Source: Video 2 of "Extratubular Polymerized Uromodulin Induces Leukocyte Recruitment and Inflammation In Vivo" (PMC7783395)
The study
Uromodulin is a protein made by kidney tubule cells that forms polymers (pUMOD) in the tubule lumen and urine. The authors ask what pUMOD does when it meets tissue outside the tubule, using mouse cremaster muscle and peritoneum, cultured cells, obstructed neonatal mouse kidneys and patient biopsies.

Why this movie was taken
It is part of the intravital microscopy of the cremaster muscle in anaesthetised wild-type (C57BL/6) mice. The printed label reads pUMOD: 10 µg of pUMOD from human urine was injected into the scrotum 2 h before the muscle was exposed and filmed. Comparison mice received saline or human albumin. The image is a single greyscale transmitted-light view with no fluorescent marker, taken with a 40x water-immersion objective; the recordings were made of postcapillary venules. The printed clock runs from 00:00 to 00:15 s, about 25 frames per second. Scale bar 20 µm. That no blocking antibody was given is inferred from the label.

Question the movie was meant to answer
How do leukocytes in the venule behave after local pUMOD injection, in terms of rolling and attachment to the vessel wall?

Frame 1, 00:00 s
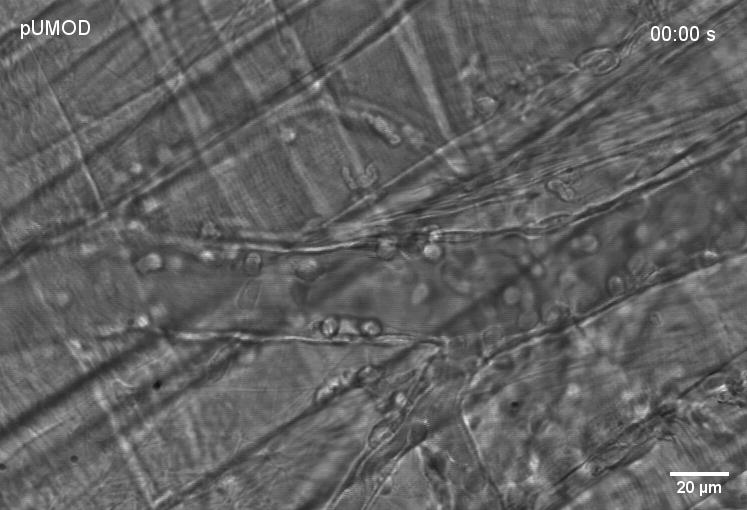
A postcapillary venule, about 30 µm across, drains blood between striated cremaster muscle fibres, and a smaller vessel joins its lower wall. This is the segment where leukocytes normally leave blood. From other work, activated endothelium displays P- and E-selectin, whose brief bonds with leukocyte ligands let cells roll far slower than the blood. Chemokines on the endothelium then switch leukocyte integrins (LFA-1, Mac-1) to high affinity, and the cells arrest on ICAM-1 and may crawl out. Surgical exposure of the muscle alone induces some P-selectin-dependent rolling, which is why the saline and albumin mice matter. The experiment asks whether pUMOD, placed in tissue it normally never contacts, pushes this cascade further, perhaps by prompting resident macrophages or mast cells to release mediators.

Two hours after injection, the venule already holds many leukocytes near its endothelium: round, refractile cells roughly 7–8 µm wide line both walls, including a row of two or three on the lower wall upstream or downstream of the junction. Others appear over the lumen, possibly on the near or far wall. Red cells are not individually resolved, probably because they flow too fast. A few rounded cells lie outside the wall, but their origin is unknown. One frame cannot separate rolling from firm adhesion; displacement over the next seconds will.

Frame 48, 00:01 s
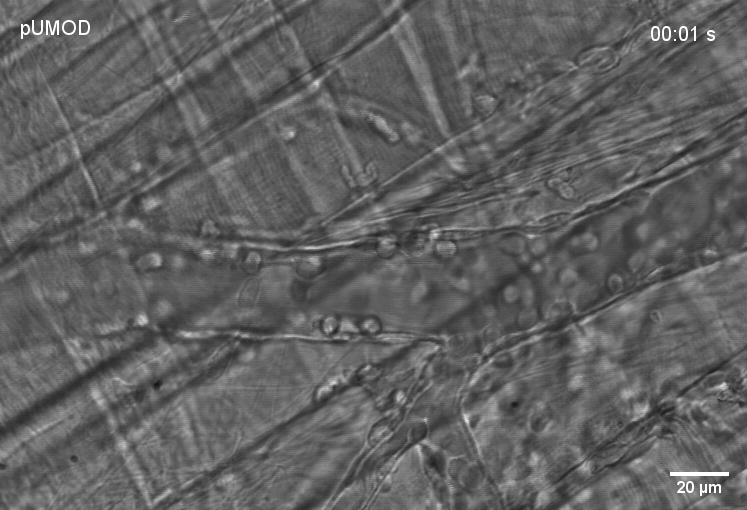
Leukocytes on this venule wall are in two states: many are held in place, and some are rolling slowly. The clearest roller, on the upper wall opposite the junction, creeps rightward by about 4–5 µm while the wall beside it stays put. That is 2–3 µm per second, far below free flow, and suits selectin bonds breaking at the rear as new ones form at the front, probably slowed further by partly activated integrins. A flattened cell farther along that wall and a rounded one over the upstream lumen each edge about 2 µm the same way. Their shared direction suggests blood drains rightward, so the row on the lower wall sits just upstream of the junction.

That row, several upper-wall neighbours and many cells over the lumen keep their positions, so the latter are probably attached to the near or far endothelium. Holding against flow suggests integrin–ICAM-1 arrest, but studies commonly require more than 30 s without movement (PMC7700516), so two seconds cannot exclude very slow rolling. The cells outside the wall also stay put, with no visible transmigration. Attributing this pattern to pUMOD requires the control mice.

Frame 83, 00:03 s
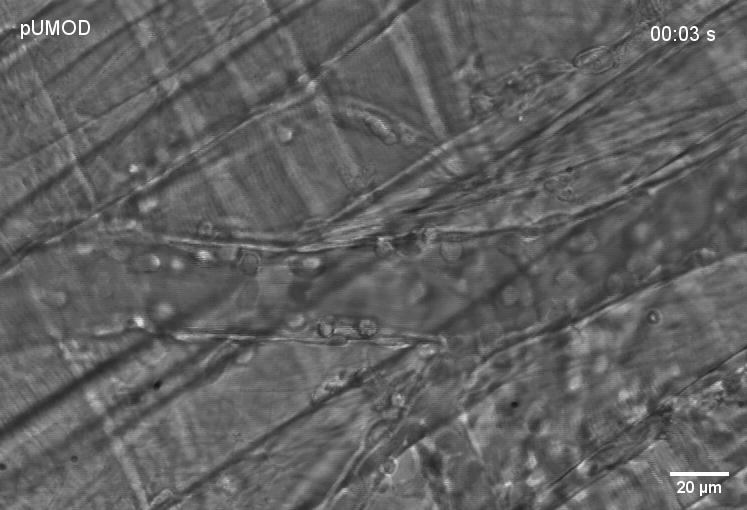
The rolling leukocyte on the upper wall keeps moving but slows: it advances a further 2.5–3 µm downstream, dropping from nearly 3 to about 1.5 µm per second before the focal plane shifts at the end. This pace fits slow rolling, in which partly activated LFA-1 or Mac-1 binding ICAM-1 probably adds drag to the selectin tethers. The slowdown could be a step toward arrest, although uneven bond lifetimes or local flow could produce it too.

The leukocytes in the lower-wall row and many over the lumen hold their places through the stable-focus frames, which strengthens the case for adhesion but still falls short of 30 s. With the refocus, several cells over the lumen fade while some upstream cells sharpen, so leukocytes lie at different depths, consistent with attachment around the vessel's circumference. That change in appearance is not detachment or new capture, and no cell is seen crossing the wall.

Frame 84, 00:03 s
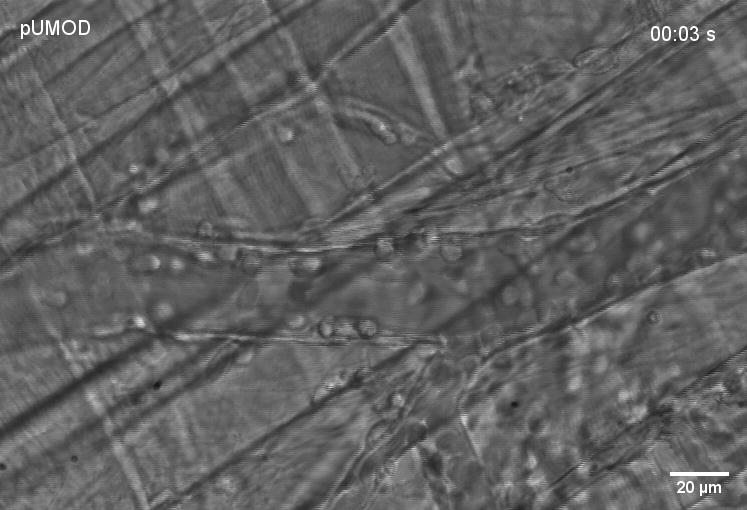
Over this fraction of a second, the leukocytes along the venule mostly keep their grip, with no resolvable rolling, capture or release. On the upper wall opposite the junction, the cells hold their positions to within about 1 µm. The earlier roller may have paused, but at its last speed it would have moved too little in this time to show arrest.

The three cells in the lower-wall row keep their spacing, as does a touching pair over the lumen just downstream. Since flow would be expected to separate or sweep away unattached cells, endothelial bonds probably hold them, plausibly through integrins and ICAM-1, although very slow rolling remains possible. Rounded cells at the mouth of the side vessel become clearer, but a further focal change accounts for this, so they are not evidence of fresh recruitment.

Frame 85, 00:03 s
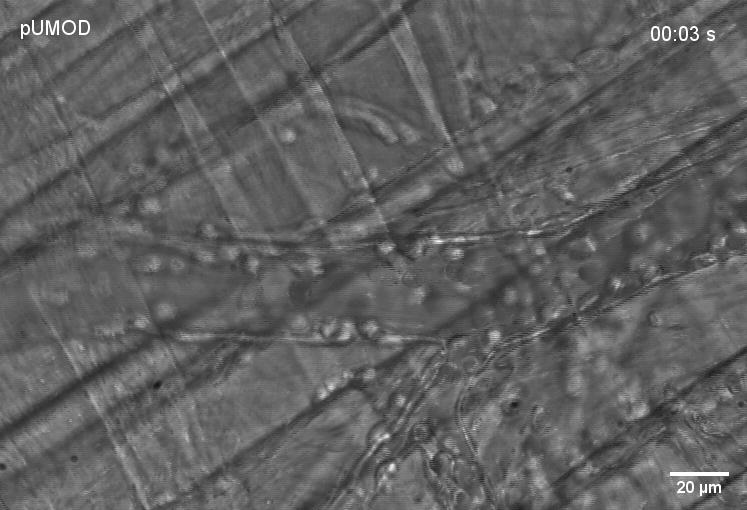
The leukocytes that can be followed stay attached, and no rolling, release or wall crossing can be identified in this interval. Focus has shifted to another depth, so cells that brighten or fade here were not necessarily captured or lost. The touching pair over the lumen holds its place, and the lower-wall row stays within about 1–2 µm, too little to call movement across a refocus. Both fit bonds that resist flow, probably integrin–ICAM-1, though slow rolling remains possible.

The new plane shows leukocytes along the lower wall downstream of the junction, and rounded cells within the side vessel, so endothelial contact probably extends beyond the upstream row. A bright cell now sits at the downstream corner of the side vessel's mouth. Faint round outlines were already nearby, so it may have been there out of focus, although arrival cannot be excluded. In other venules, disturbed, low-shear flow at confluences favours adhesion; that may contribute here, independently of pUMOD.

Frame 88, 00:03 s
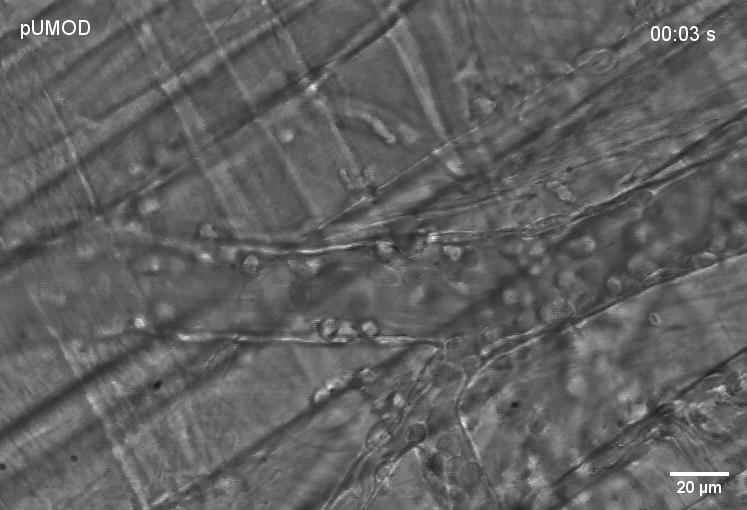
The leukocytes on the venule wall show no resolvable rolling, capture or release in this roughly tenth of a second. The three cells in the lower-wall row keep their places and spacing. With focus now near their widest outline, they look mostly rounded and sit on the lumen side of a continuous wall line. This suggests tethered or arrested cells that have not yet flattened to crawl, and none is visibly crossing.

The bright cell at the downstream corner of the side vessel fades without sliding away as focus moves. That favours a cell at another depth over the fresh arrival I left open earlier, and its fading does not show detachment. Rounded outlines now clearer in the side vessel's mouth add to the impression of cells held at the confluence, although their identity and attachment remain uncertain. A tenth of a second is too short to exclude slow rolling.

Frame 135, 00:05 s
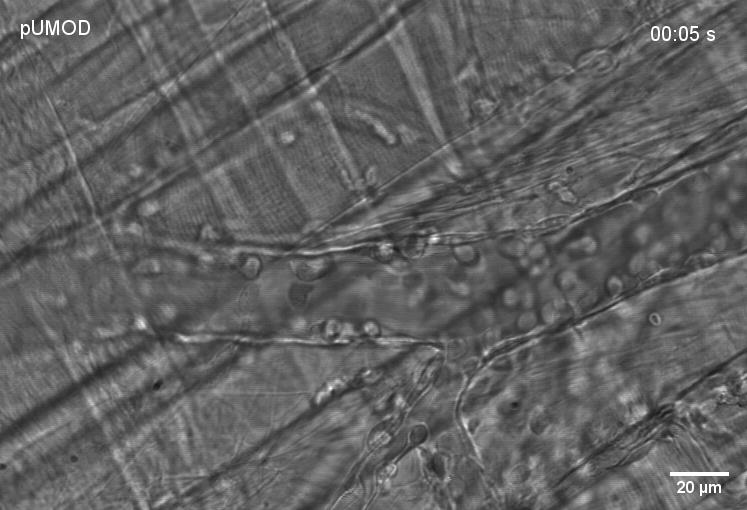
The leukocyte rolling on the upper wall has not arrested. It advances another 3–4 µm downstream at about 2 µm per second, while the wall and the bright cell just behind it stay put. Its progress is fairly even, quickening slightly toward the end and without a clear stop. That fits selectin tethers failing at its rear about as fast as new ones form at its front, with partly activated integrins probably adding drag, though its bonds are not visible here. For contrast, two faint, small rounded bodies, perhaps platelets or out-of-focus leukocytes, pass downstream along the upstream lumen at roughly 40–70 µm per second, so blood is still flowing past the held cells.

The roller's neighbours stay attached: the lower-wall row shifts by no more than about 1 µm, and the downstream cluster over the lumen, including the touching pair, keeps its arrangement. These cells have now resisted flow for about five seconds, so rolling at this cell's pace would have shown. Firm adhesion through integrins is more likely, though still short of the 30 s criterion. Sharper outlines on some cells come with refocusing, and no wall crossing is seen.

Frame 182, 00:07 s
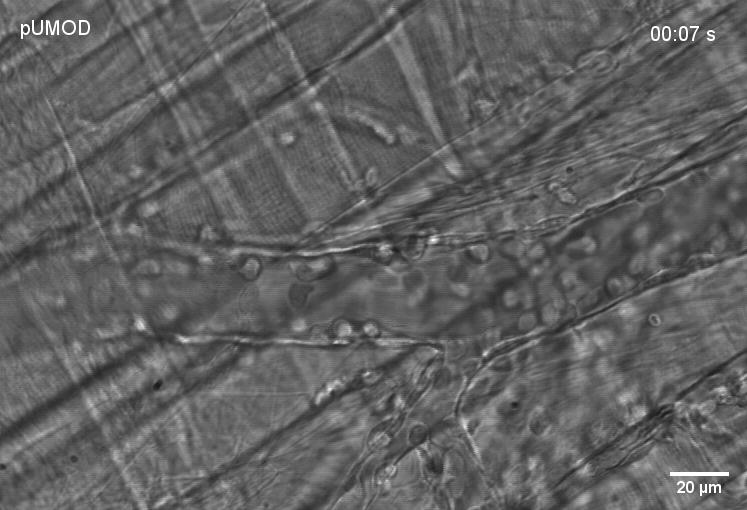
The leukocyte on the upper wall keeps rolling, covering about 5 µm downstream at 2.5–3 µm per second, its fastest steady stretch since the opening seconds. Selectin bonds are probably being replaced front to rear fast enough to avoid large jumps, with weak integrin engagement adding drag.

The lower-wall row is no longer still. Its upstream cell, which had barely moved, creeps forward about 3 µm and then begins to roll over its wedge-shaped middle neighbour, so the two outlines merge; the wedge and the downstream cell stay put. Its bonds probably gave way after several seconds of holding, so a cell that looks adherent can still resume rolling.

A second rounded cell emerges beside one on the downstream lower wall while focus is steady, so it probably moved there. Rounded outlines deep in the side vessel also change their arrangement, which points to slow passage of blood cells there. The bright cell upstream on the upper wall and the downstream cluster over the lumen still resist flow at about seven seconds, consistent with integrin-mediated arrest. No leukocyte is seen crossing the wall.

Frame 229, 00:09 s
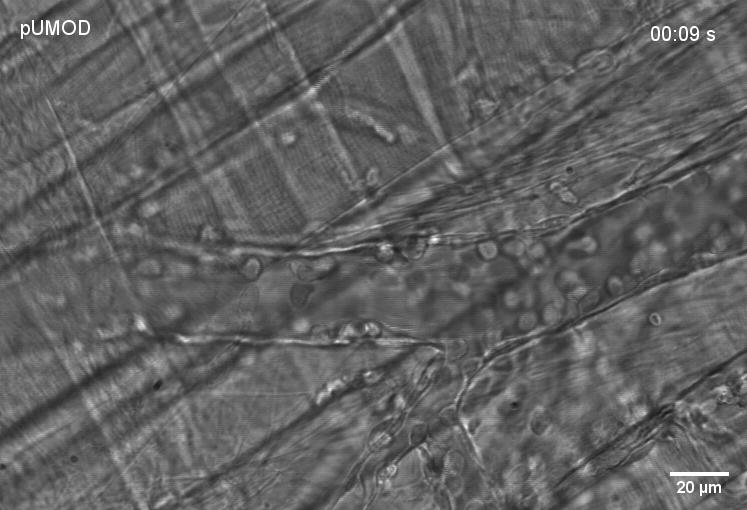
The leukocyte on the upper wall is still rolling, but it slows again. It covers a little under 3 µm downstream, most of it in the first second, then moves less than 1 µm in roughly the last half second, just short of two held cells. Longer-lived bonds, weak integrin engagement or sheltering from flow by those neighbours could each brake it. It has slowed before and moved on, so this is not yet arrest.

The lower-wall row now holds a second clear case of rolling. The upstream cell clears its wedge-shaped middle neighbour within about half a second, at roughly 5–6 µm per second, then slows as its leading edge meets the downstream cell. That cell barely moves, and the wedge stays attached. Rolling therefore resumed and braked within about two seconds, again next to a held cell, where new bonds or shelter from flow may slow it.

The bright upstream upper-wall cell and the downstream cluster over the lumen have kept their places for about nine seconds, as integrin-mediated adhesion would predict. A rounded outline now appears at the side vessel's mouth; it could be a cell draining in or one coming into focus. No cell visibly crosses the wall.

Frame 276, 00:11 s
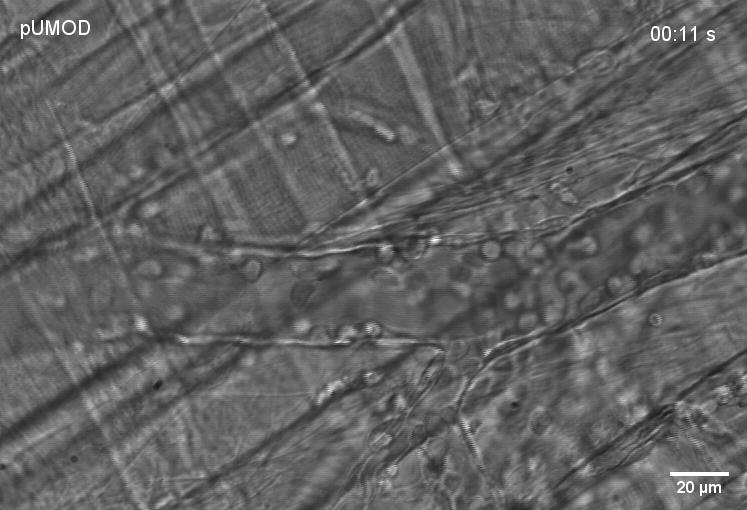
The leukocyte rolling along the upper wall has almost stopped. Over about two seconds it gains only about 0.7 µm downstream, under half a micrometre per second, beside two cells that hold their places. Its selectin bonds are probably now reinforced by more LFA-1 or Mac-1 binding to ICAM-1, but shelter from flow behind those neighbours could also slow it. Because it has slowed and sped up before, I would call this near-arrest rather than firm adhesion.

The lower-wall roller also comes nearly to rest. Its leading edge gains no more than about 1 µm against the downstream cell, and its outline then becomes hard to separate from its neighbours'. The gap that seems to open between the wedge-shaped cell and the downstream one is where this outline fades; neither held cell moves back against flow.

The bright upstream cell and the touching pair over the lumen have now resisted flow for about 11 seconds, consistent with integrin-mediated adhesion. No release or wall crossing is visible.

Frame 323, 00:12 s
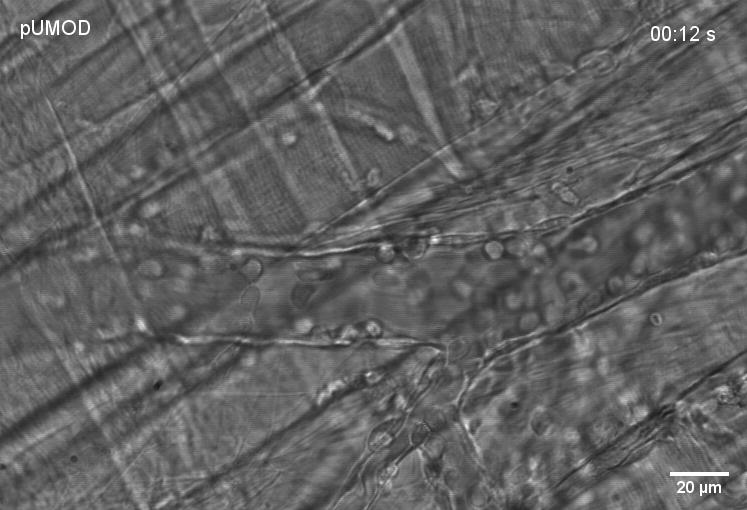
A leukocyte lets go. A round, out-of-focus cell over the lumen just downstream of the junction, held in place for about eight seconds or more, begins to edge forward at about 00:12 and is then carried about 25 µm downstream in roughly two-thirds of a second, near 40 µm per second. It is lost from view near the held cells on the upper wall. Its bonds probably failed together under flow, so several seconds of holding does not guarantee firm arrest. A faint, small body also passes along the upstream lumen at roughly 50 µm per second.

The leukocyte on the upper wall stays in near-arrest, gaining only about 0.7 µm in just under two seconds. It has now been this slow for some four seconds, which modestly favours growing integrin–ICAM-1 adhesion, though shelter beside the held cells could look the same and it is still creeping.

The bright upstream upper-wall cell, the touching pair over the lumen and several cells along the downstream lower wall have kept their places, so their adhesion has outlasted about 12 seconds of flow. The lower-wall row shows no consistent advance. Outlines in the side vessel are clearer, which does not show new recruitment. No wall crossing is visible.

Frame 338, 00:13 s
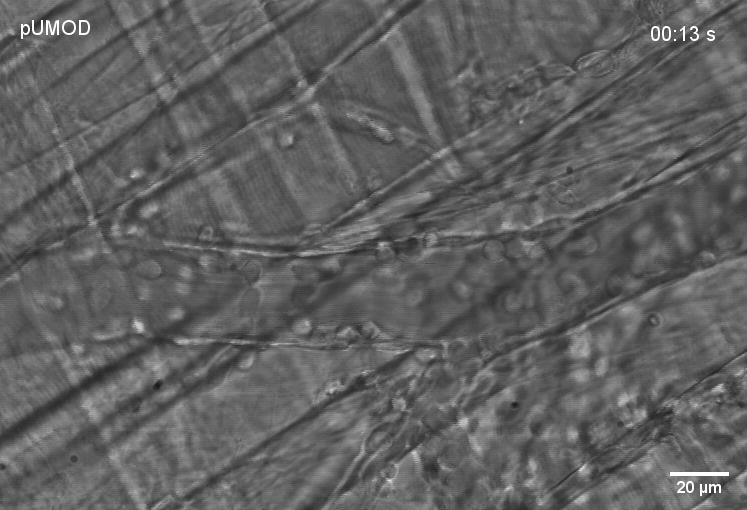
The leukocyte on the upper wall has no resolvable movement over this roughly half-second interval. Even at its last speed it would have advanced only about 0.2 µm, so this is compatible with either near-arrest or full arrest. The cells just upstream on that wall, the lower-wall row and the downstream cluster over the lumen also keep their positions through the stable-focus frames. Their adhesion has now outlasted about 13 seconds of flow, most simply through integrin–ICAM-1 bonds, with no further release or wall crossing seen.

The confluence is quiet as well. Rounded outlines in the neck of the side vessel and deeper within it keep their arrangement while focus is steady, so blood cells there are moving very slowly or are held during this interval. Their identity is unclear. The changes and fading of outlines at the end follow a focus shift, not movement or detachment.

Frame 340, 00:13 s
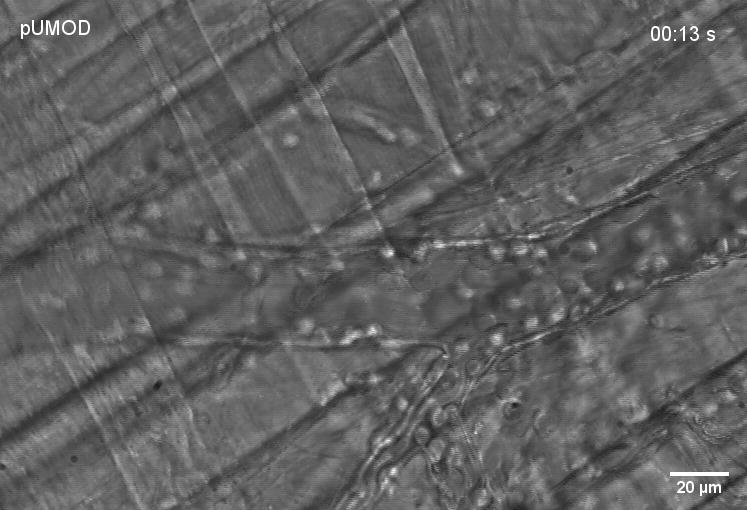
The leukocytes show no resolvable rolling, capture or release in this interval of about a tenth of a second. Focus moves to a depth where the downstream venule wall is sharp, which shows better how far attachment extends. At least half a dozen rounded cells sit along about 65 µm of the lower wall just downstream of the junction, and others cluster on the wall opposite. So many could not have arrived in this time, so they were already there, out of focus. The upstream row keeps its order to within about 1 µm.

Leukocytes therefore contact both walls across the confluence, consistent with selectin and ICAM-1 display over a long stretch of endothelium rather than one hot spot, though low shear at the junction may also contribute. Several rounded cells are now clear in or beside the side vessel. Whether they are held, passing through or outside its wall remains unclear. None is visibly crossing a wall.

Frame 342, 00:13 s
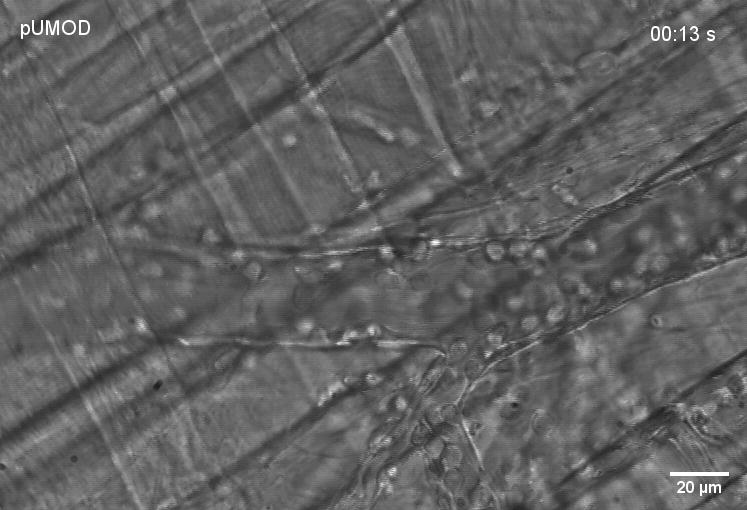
The leukocytes keep their contacts over this interval of less than a tenth of a second, with no resolvable rolling, capture or release. Focus moves to another depth, so the change in appearance is optical. Three neighbouring cells on the upper wall just downstream of the junction, the former roller and the two cells it stopped behind, stay in place and now show rounded outlines; the roller's is about 7 µm across. They still look rounded on the lumen side, with no sign of flattening or of crossing the wall. The cells along the downstream lower wall also keep their order.

The cell at the side vessel's mouth stays within about 2 µm as its outline sharpens, so it was already there. Deeper in that vessel, several outlines now look closely packed and somewhat angular, as if cells press against one another. Crowded leukocytes would fit, and could slow drainage and lower shear at the confluence, but slow-moving red cells or cells outside the wall remain possible, and so brief a view cannot show whether they are held.

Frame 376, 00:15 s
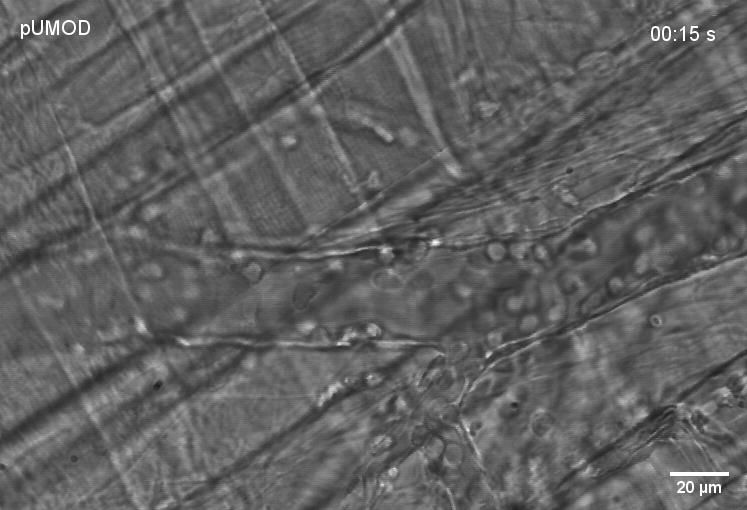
The venule ends the movie with most of its leukocytes still attached. The cell that rolled along the upper wall shows no clear advance in just over a second, so it has slowed from 2–3 µm per second to near-arrest or arrest. Its selectin tethers have probably been reinforced by integrin–ICAM-1 bonds.

The two cells it stopped behind keep their places, although the farther one narrows and shifts by about 1 µm, perhaps changing shape on the wall. The lower-wall row and the downstream cluster over the lumen also hold as focus settles. Many cells have now resisted flow for about 15 seconds, half the usual adhesion criterion, while another faint, small body slips past along the upstream lumen at about 30 µm per second. Elongated outlines beside the downstream lower wall and pale ovals over the lumen could be leukocytes flattening or endothelial contours; neither shows crawling. Outlines in the side vessel's neck change again, but refocusing early in the interval makes them hard to track.

Two hours after pUMOD, attachment therefore predominates here, alongside slow rolling and one release, with no wall crossing seen. That fits activated endothelium; whether pUMOD caused it, and through which cells, needs the saline and albumin mice.

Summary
A postcapillary venule lets leukocytes leave blood in stages: from other work, endothelial selectins support rolling, then chemokine-activated integrins arrest cells on ICAM-1. At 00:00, two hours after pUMOD, many rounded leukocytes already line this 30 µm venule and lie over its lumen, so recruitment began before filming. Most cells that can be followed, including several on the upstream upper wall, hold their places to 00:15.

One upper-wall leukocyte rolls about 16 µm downstream by 00:07, slows, and reaches near-arrest from about 00:09; by 00:15 it has travelled roughly 21 µm and lies beside held cells. Selectin tethers reinforced by integrins probably explain this, but no molecule is labelled.

Adhesion is not fixed. In the lower-wall row, the upstream cell barely moves until about 00:06, rolls over its neighbour by 00:08 and stops against the next cell, about 9 µm on. A flattened cell on the far upper wall creeps about 11 µm by 00:12. At 00:12 a cell held over the lumen for about eight seconds lets go and is carried some 25 µm downstream. No leukocyte visibly crosses the wall.

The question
After local pUMOD, most trackable leukocytes stay attached. A few roll slowly, usually at about 1–3 µm per second, and two of these brake next to held cells. The frames at 00:00, 00:03, 00:07 and 00:13 show the main roller's progress; 00:13 and 00:15 show almost no further advance.

The study's control movie, also one venule, looks different: many leukocytes roll through at roughly 10–15 µm per second and few keep their places. Rolling there fits the P-selectin response to surgery (PMC4396399). The pair therefore suggests a shift from rolling to slow rolling and attachment with pUMOD.

The answer remains partial. Fifteen seconds is half the usual 30 s criterion (PMC7700516), refocusing hides some cells, and only occasional faint bodies reveal the faster flow. One venule per condition cannot show that pUMOD caused the difference, because flow and vessel geometry may also differ.

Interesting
1. Two rolling leukocytes stop just upstream of held cells, one on each wall (00:09, 00:13). Neighbours may shelter them from flow, or that endothelium may present more chemokine or ICAM-1. The slowing is clear; its cause is uncertain. Longer recordings with flow measurements, ICAM-1 labelling and integrin blockade could separate these.

2. Many leukocytes attach downstream of the confluence, and the side vessel contains crowded rounded outlines that rearrange slowly (00:03, 00:06–00:07, 00:15). Low shear, or cells delivered by the tributary, may favour adhesion there. I am moderately sure of the cells, but not of local enrichment. Comparing adhesion with wall shear along straight and branching venules, in pUMOD and control mice, would test it.

3. Rounded cells outside the venule persist among the muscle fibres (00:00, 00:07, 00:15). They could be emigrated leukocytes, resident macrophages or mast cells, or cells held in capillaries. Their identity is unknown. Ly6G, F4/80, mast-cell and endothelial labelling would identify them; depleting candidate resident cells would test whether they relay the pUMOD signal.

